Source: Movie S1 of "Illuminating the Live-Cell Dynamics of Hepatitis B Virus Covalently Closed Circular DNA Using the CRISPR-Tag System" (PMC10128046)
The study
The authors build a live-cell system to see single foci of hepatitis B virus circular DNA in nuclei of DI-3 cells, a HepG2-derived human line making dCas9-14xGFP11 and GFP1-10-NLS. Guide RNAs bring the assembled green GFP complex to a CRISPR-Tag sequence placed in the episome.

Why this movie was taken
It tests the system on a different episome, a transfected CRISPR-Tag plasmid with (TR+) or without (TR-) the terminal repeat of Kaposi's sarcoma-associated herpesvirus (KSHV), in cells with or without that virus's LANA protein, fused to mCherry. Top: LANA+ TR+, CRISPR-Tag foci in green (left) and mCherry-LANA in red (right). Bottom left: LANA- TR+, green. Bottom right: LANA+ TR-, green only. Maximum projections of z stacks (20 steps of 0.5 µm), one every 15 min. Each panel has its own clock in minutes; the end labels read 720 (top), 1410 (bottom left) and 735 (bottom right). Scale bars 10 µm. The arrowheads at the end are not explained.

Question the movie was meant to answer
What happens to the green foci when a cell divides, and does it differ with TR and LANA?

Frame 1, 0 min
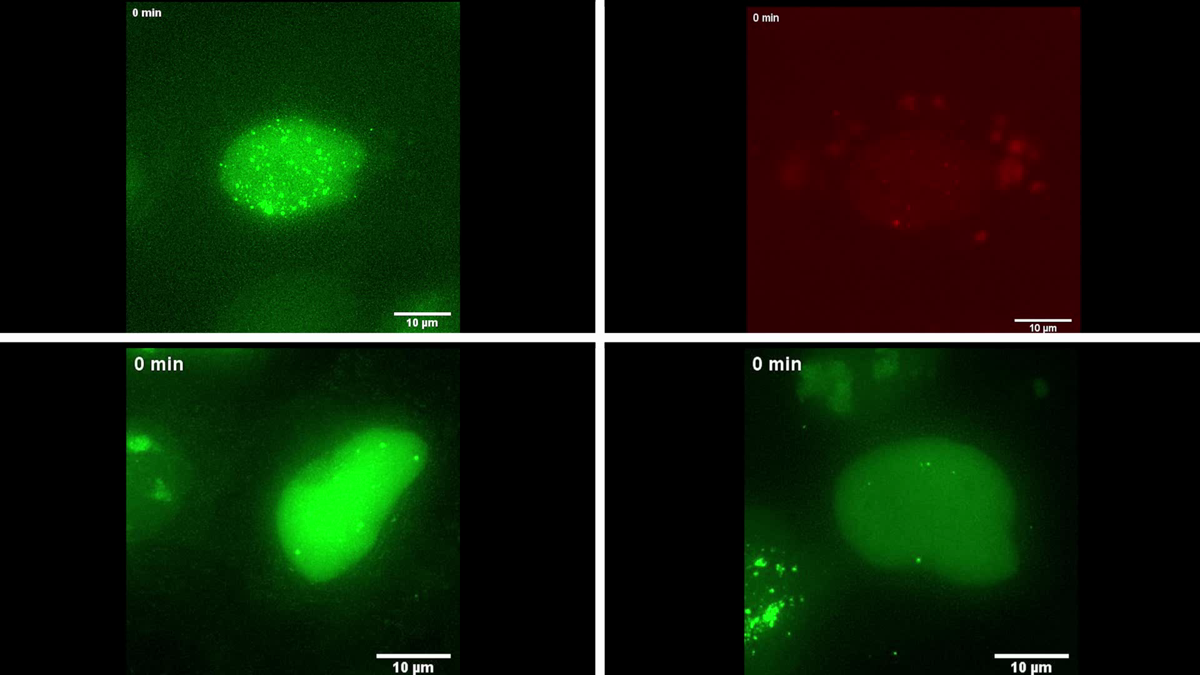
Each nucleus here carries transfected plasmids that have no centromere, so nothing in the cell's own machinery guarantees their passage to daughter cells. Guide RNAs bring dCas9-14xGFP11 to the CRISPR-Tag, and GFP1-10-NLS completes the fluorophore there. A focus therefore reports a plasmid or a cluster of them, while unbound complex gives the nuclear haze. In KSHV infection, LANA is known to bind the terminal repeats through its C-terminal domain and nucleosomes (H2A/H2B) through its N-terminus, tethering episomes to mitotic chromosomes and supporting their replication (PMC4982378). The experiment removes either half of that tether and asks where the foci go at division.

All three central cells are in interphase: the NLS-bearing reporter is confined to smooth-edged nuclei with no condensed chromosomes. The LANA+ TR+ nucleus holds dozens of foci throughout its projected area. mCherry-LANA is only faintly nuclear, but it forms about a dozen puncta, and once the two panels are aligned most of them fall on plasmid foci, the brightest on a large cluster near the nuclear margin. That is what LANA bound to TR plasmids should look like, although most foci carry no visible punctum. The brighter clumps outside the nucleus are probably aggregates or autofluorescent lysosomes, not episomes. The LANA- TR+ and LANA+ TR- nuclei show only a few foci each over a strong haze, which could hide dim ones. Because a neighbour of the TR- cell has many foci, plasmid uptake may vary widely, so these starting counts alone cannot show a LANA effect.

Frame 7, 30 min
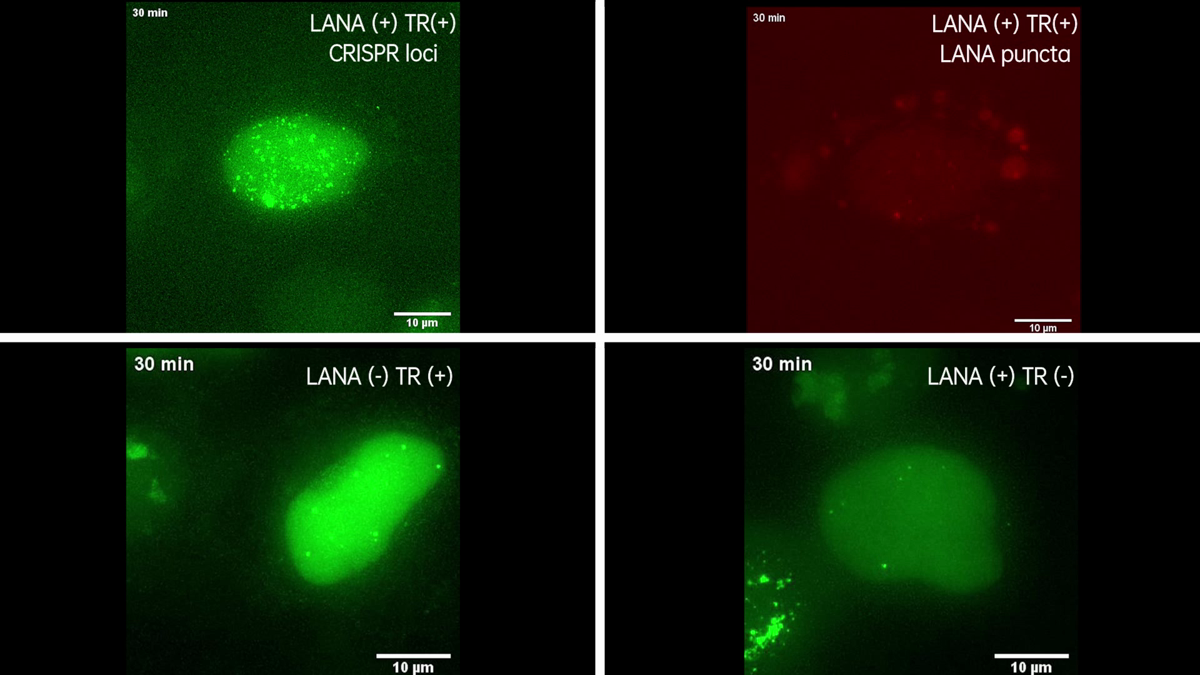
All three cells remain in interphase and have kept their plasmids inside intact nuclei, so partitioning has not yet been tested. The reporter stays sharply nuclear, and each nucleus only shifts or changes shape slightly.

The brightest foci largely travel with their nuclei: the one at the narrow tip of the LANA- TR+ nucleus and the one at the lower edge of the TR- nucleus both persist. Plasmids in these two nuclei therefore seem locally confined even without a complete LANA-TR tether, probably by crowded chromatin, though 15-min sampling misses faster motion and the dimmer TR- foci change arrangement from frame to frame. A few extra dim foci become discernible in the LANA- nucleus, most simply because less of its body is saturated by haze, and not because plasmids have replicated.

In the LANA+ TR+ cell, the dense field of foci persists. The bright LANA punctum near the lower nuclear margin still sits on a large cluster of foci, and most of the weaker puncta also lie on foci, so LANA and TR plasmids stay together for at least half an hour. The clumps outside the nucleus rearrange around it, which fits mobile vesicles such as lysosomes better than chromatin-bound episomes.

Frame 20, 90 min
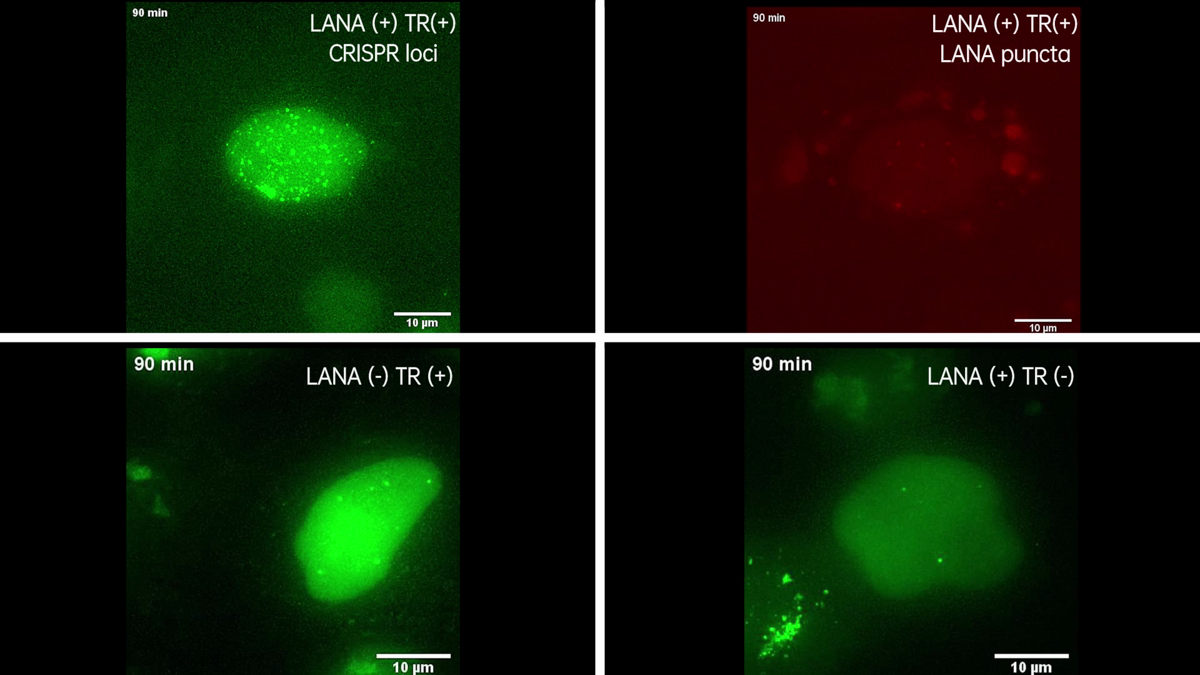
All three cells remain in interphase, so the plasmids are still carried by intact nuclei and segregation is untested. The nuclei themselves are being turned and deformed, probably by cytoskeletal forces and cell movement.

In the LANA+ TR- cell, the nucleus appears to rotate as its lobe swings sideways. Its brightest focus passes from near the lower edge to a more interior projected position, while the upper focus shifts the opposite way. Rotation explains much of this, but their spacing also shortens, so deformation, tilt or some plasmid movement through chromatin probably contributes. The LANA- TR+ nucleus reshapes into a tapered form with a broader body, yet keeps its tip focus and several others, supporting retention during interphase without LANA.

The LANA+ TR+ nucleus keeps its dense foci. Several LANA puncta are now easier to see inside it, the brightest still on the large cluster of foci, and nearly all of them coincide with plasmid foci. This fits LANA bound to TR plasmids. Only about one focus in ten shows such a punctum, so LANA on the rest, if present, is too weak to see.

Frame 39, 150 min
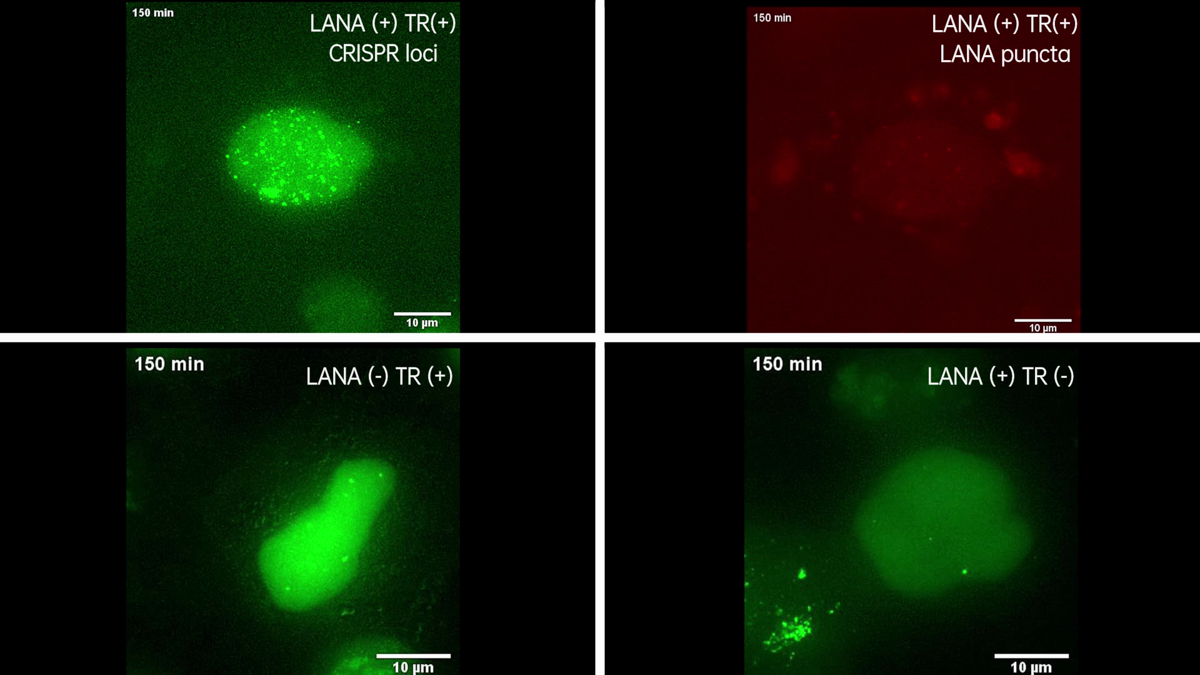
All three cells remain in interphase, with no condensed chromosomes, but the LANA- TR+ nucleus is being strongly deformed. Over the hour its tapered form pinches into a rounded lobe and a broad body joined by a waist, while the whole nucleus shifts. This is not division: the NLS reporter stays nuclear and runs continuously through the waist. Cytoskeletal squeezing as the cell moves or is crowded by neighbours probably causes it.

Its plasmids mostly follow this reshaping. The tip focus and its neighbour stay in the narrow lobe, and two others stay in the body, so plasmid confinement without LANA survives considerable strain. One focus near the body's upper edge is lost from view, perhaps into the haze.

In the TR- nucleus, the brightest focus persists and now lies near a lobe boundary. The upper focus can be followed from frame to frame as it moves inward toward it, and their projected spacing falls from about 11 to 6.5 µm. Tilting of the nucleus or movement through the nucleoplasm could do this, so confinement here looks looser than in the other two nuclei. The LANA+ TR+ nucleus keeps its dense foci. Its brightest LANA punctum dims at the large cluster, but other puncta still lie on foci, so LANA binding appears to vary between plasmids and over time, unless the puncta simply shift in depth.

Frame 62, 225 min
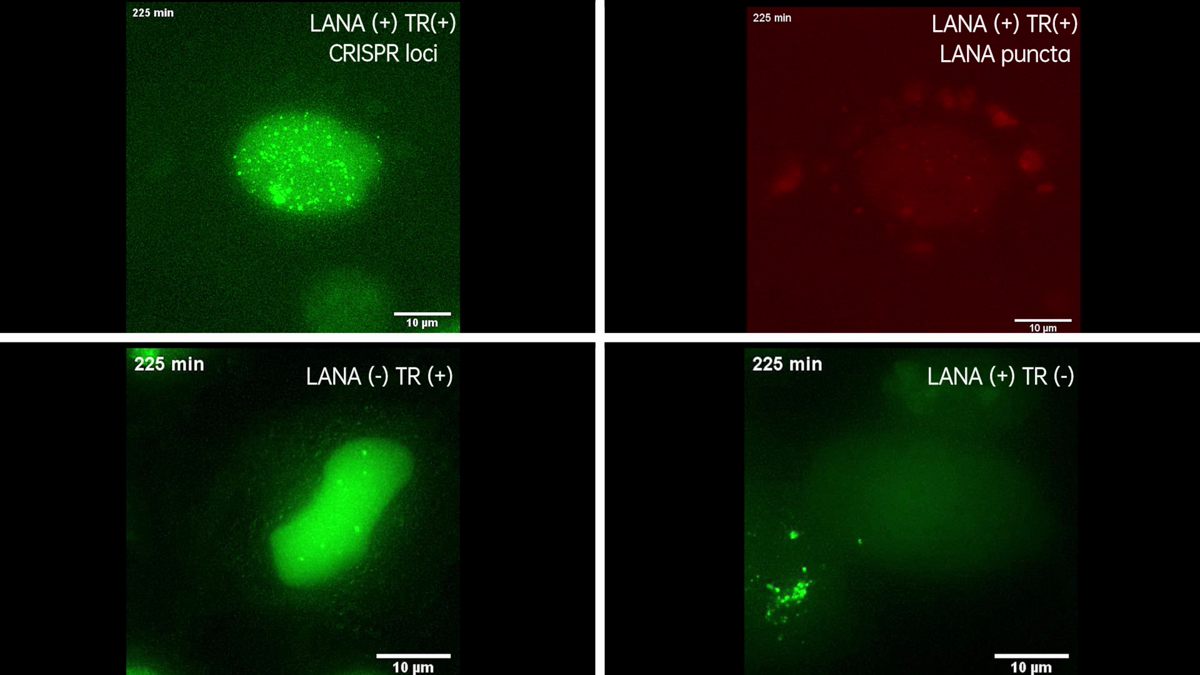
The LANA+ TR- cell has entered mitosis, so plasmids lacking TR are the first to lose their nuclear container. Its nucleus stayed sharply bounded while its cleft deepened. Then, within one 15-min step (195 to 210 min), the NLS reporter spilled into a larger, dimmer, blurred area, as expected when the nuclear envelope breaks down. The neighbour's foci stay bright, which argues against general bleaching or defocus. Chromosomes are unlabelled, so the mitotic stage is uncertain.

The brightest focus faded from view shortly before breakdown. Afterwards one focus sits at the cell's periphery, near or just beyond the former nuclear margin. It could be a plasmid left outside the chromosomes because LANA has no TR to bind, but its origin is unclear, and rounding may have carried other foci out of the imaged depth.

The other two cells remain in interphase. The LANA- TR+ nucleus evens into a dumbbell while keeping foci in both lobes, and the LANA+ TR+ nucleus retains its dense foci and faint LANA puncta.

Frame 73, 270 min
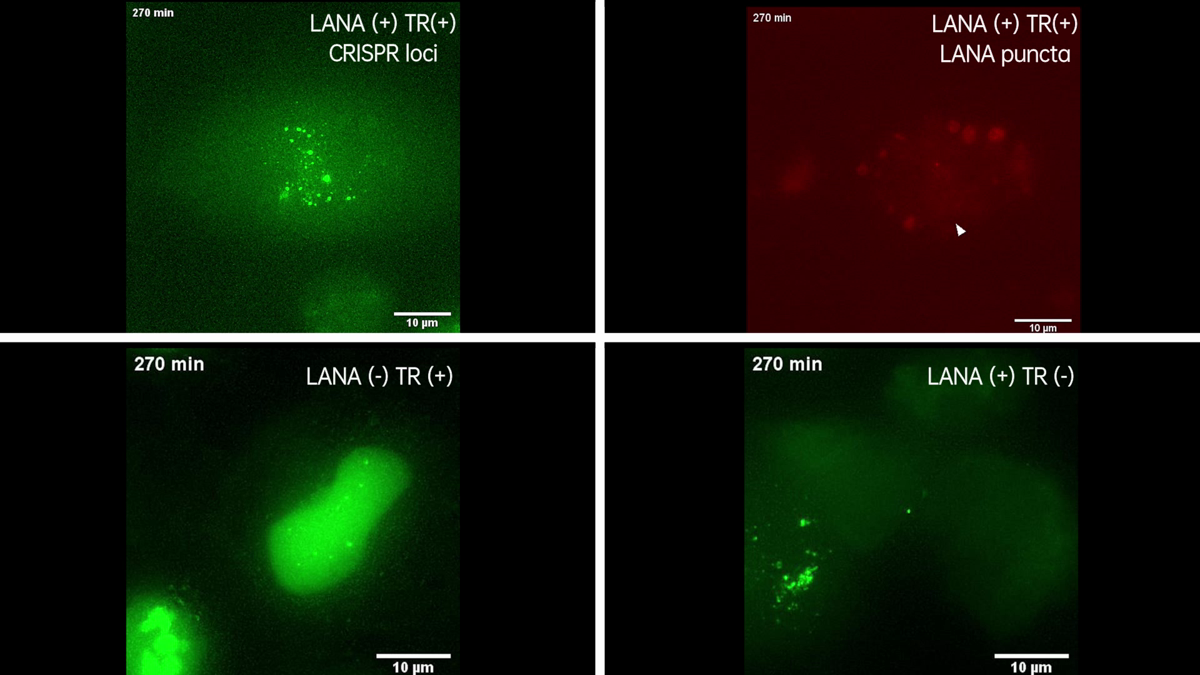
Two cells now put plasmid partitioning to the test. In the LANA+ TR+ cell, the nuclear envelope breaks down between 255 and 270 min: the NLS reporter floods the cytoplasm, yet dozens of foci stay together and gather into an irregular central band. This is what plasmids riding on chromosomes congressing toward a metaphase plate should look like, and it fits LANA-TR tethering, although the chromosomes are unlabelled. Resolvable bright foci drop from about 100 to about 60, perhaps because they merge, leave the imaged depth or are lost. Most LANA has become diffuse, but one distinct punctum lies exactly on one of the brightest foci in the band, so LANA is still with plasmid after the envelope is gone.

The LANA+ TR- cell divides between 240 and 255 min, resolving into two rounded daughters that then spread, with the reporter not yet clearly reconcentrated in nuclei. Its one visible focus moves from the cell's periphery across the cell, then lies at the inner side of one daughter and finally near the gap between them, as expected for an untethered plasmid left in cytoplasm, though one focus proves little. A fainter, elongated signal appears at the junction itself from 255 min; it is separate from the focus and is probably reporter gathered at the midbody.

The LANA- TR+ cell remains in interphase, its nucleus broadening at one lobe.

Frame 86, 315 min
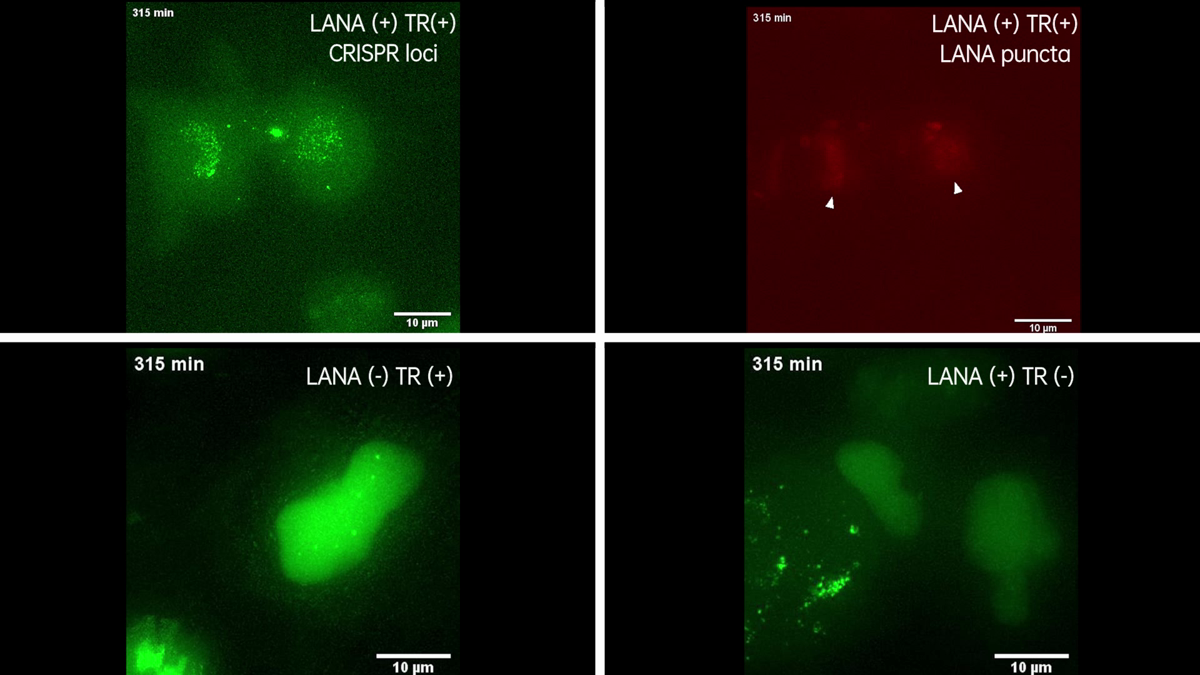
The LANA+ TR+ cell completes chromosome segregation and carries most of its visible plasmids with it. The foci compact into a narrow plate at 285 min, split into two parallel bands about 8 µm apart by 300 min, then lie about 18 µm apart in two daughters as the cell furrows by 315 min. This metaphase-to-anaphase choreography strongly implies attachment to chromosomes. LANA follows the same course: a faint LANA plate lies over the foci at 285 min, a LANA punctum sits on a bright focus in one separating band at 300, and two LANA patches match the two sets of foci at 315. This supports a LANA-TR tether, though LANA is also known to coat mitotic chromosomes without episomes (PMC4982378). Many fine foci in both daughters make substantial plasmid loss at mitotic entry unlikely. Retention is incomplete: a bright cluster and a few small foci remain between the daughters. The cluster carries no visible LANA, as expected if it is untethered or aggregated plasmid.

The LANA+ TR- daughters rebuild nuclei, re-importing the NLS reporter by 285–300 min, but neither nucleus shows a clear focus. The one between them is lost from view, consistent with plasmid exclusion, though it may have dimmed or left the imaged depth.

The LANA- TR+ cell stays in interphase, with foci in both lobes.

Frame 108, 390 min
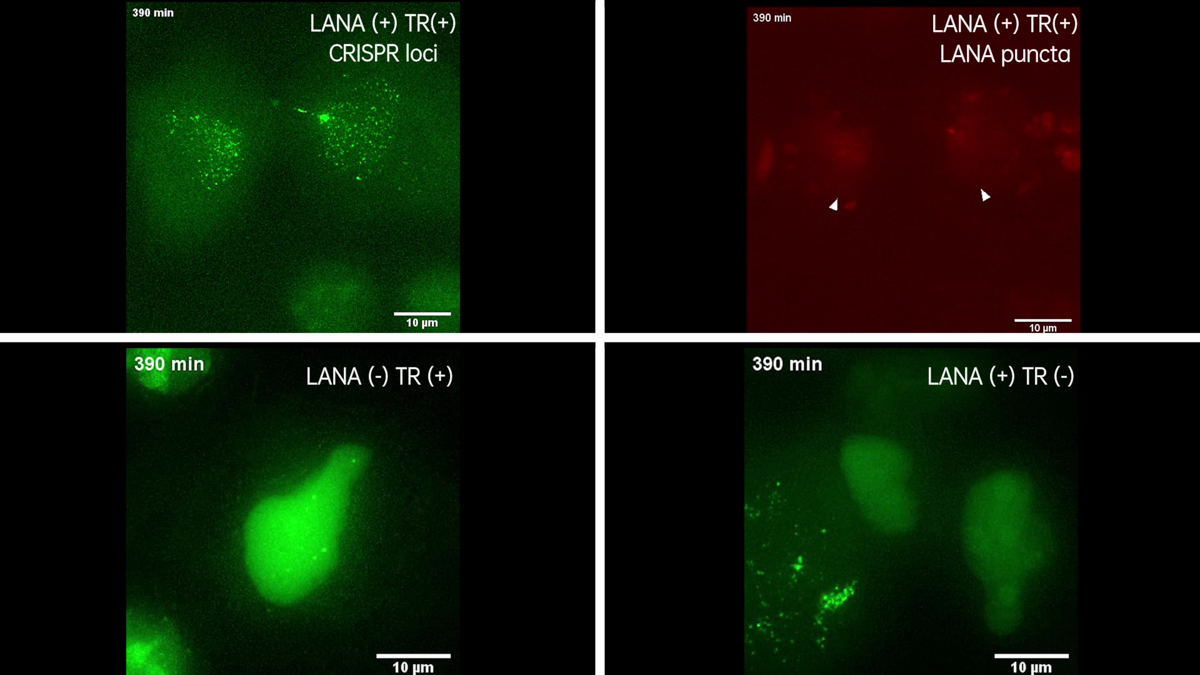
The LANA+ TR+ daughters keep their plasmids as they leave mitosis. In each, the compact band of foci loosens into a broad field of separate puncta, as expected if tethered plasmids spread with decondensing chromatin. By 390 min the two daughters together show about as many resolvable foci as their mother did, roughly 120, so the drop during mitosis reflected crowding or depth more than loss. LANA also broadens into a dim patch over each field, now too diffuse to match single foci. The reporter haze is still not clearly concentrated in these nuclei, so nuclear reassembly cannot be dated from it.

The bright cluster left between the daughters reaches the inner edge of one daughter's field by 330 min, then trails a thin streak toward its sister. From 345 min a bright LANA punctum coincides with this cluster, which carried none before. My earlier reading of it as probably untethered is therefore weaker: it may be a plasmid aggregate that LANA binds late, or DNA stretched through the intercellular bridge. A separate faint spot stays midway between the daughters, probably the midbody.

The LANA+ TR- daughter nuclei, one visibly broader, still show no clear foci while their neighbour's remain bright, supporting loss at division. The LANA- TR+ nucleus remains in interphase; its narrow lobe is squeezed into a tail after 360 min, yet retains its tip focus.

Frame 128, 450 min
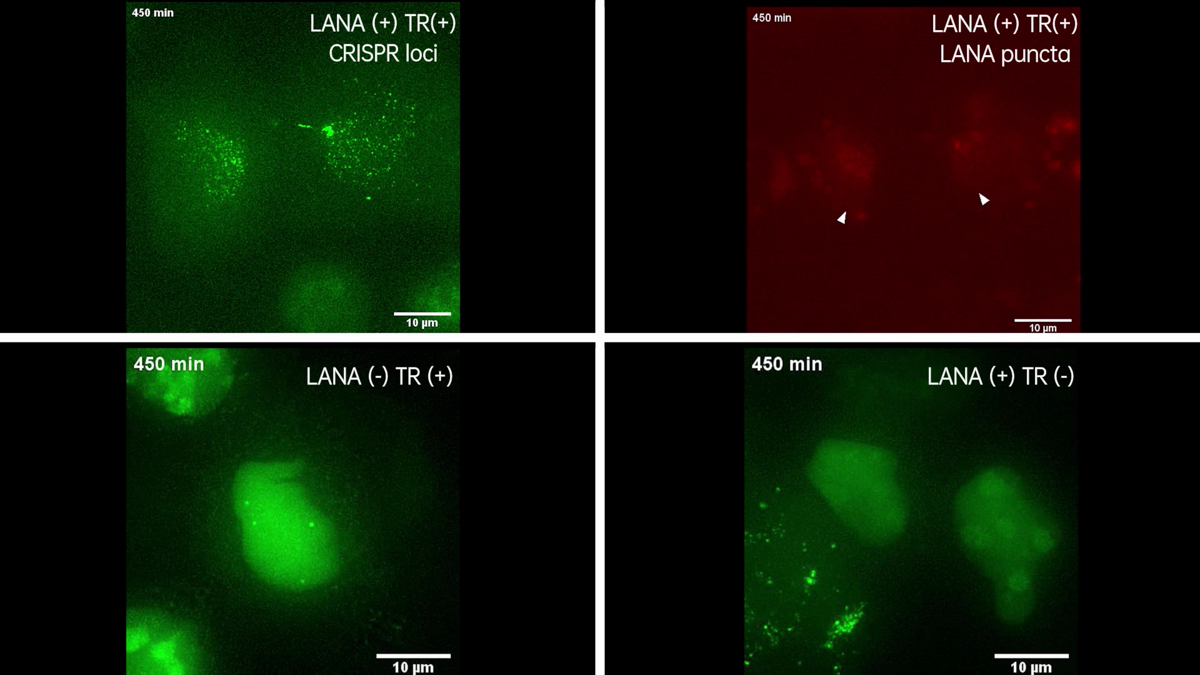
The LANA- TR+ nucleus recoils from its strained shape while staying in interphase. Its tail shortens within one 15-min step (390 to 405 min), then folds beside the body as a cleft-bounded flap, as if a cytoskeletal pull or squeeze had been released. The reporter remains nuclear throughout. The tip focus rides back with the retracting tail to its base at 405 min, then is no longer identifiable, while two foci become clear along the opposite margin by 420 min. Rolling of the nucleus could explain both, so these need not be lost or new plasmids.

In the LANA+ TR- pair, one daughter nucleus spreads, as expected after mitosis. Its sister shows several round bodies, roughly 2-3 µm wide, too large and smooth for typical plasmid foci; they are probably nucleoli collecting reporter, or nuclear lobes. Plasmid loss remains the best reading.

Both LANA+ TR+ daughters retain many separate foci three hours after entering mitosis. The cluster and streak between them also persist, favouring a stable aggregate or trapped DNA over transient lagging.

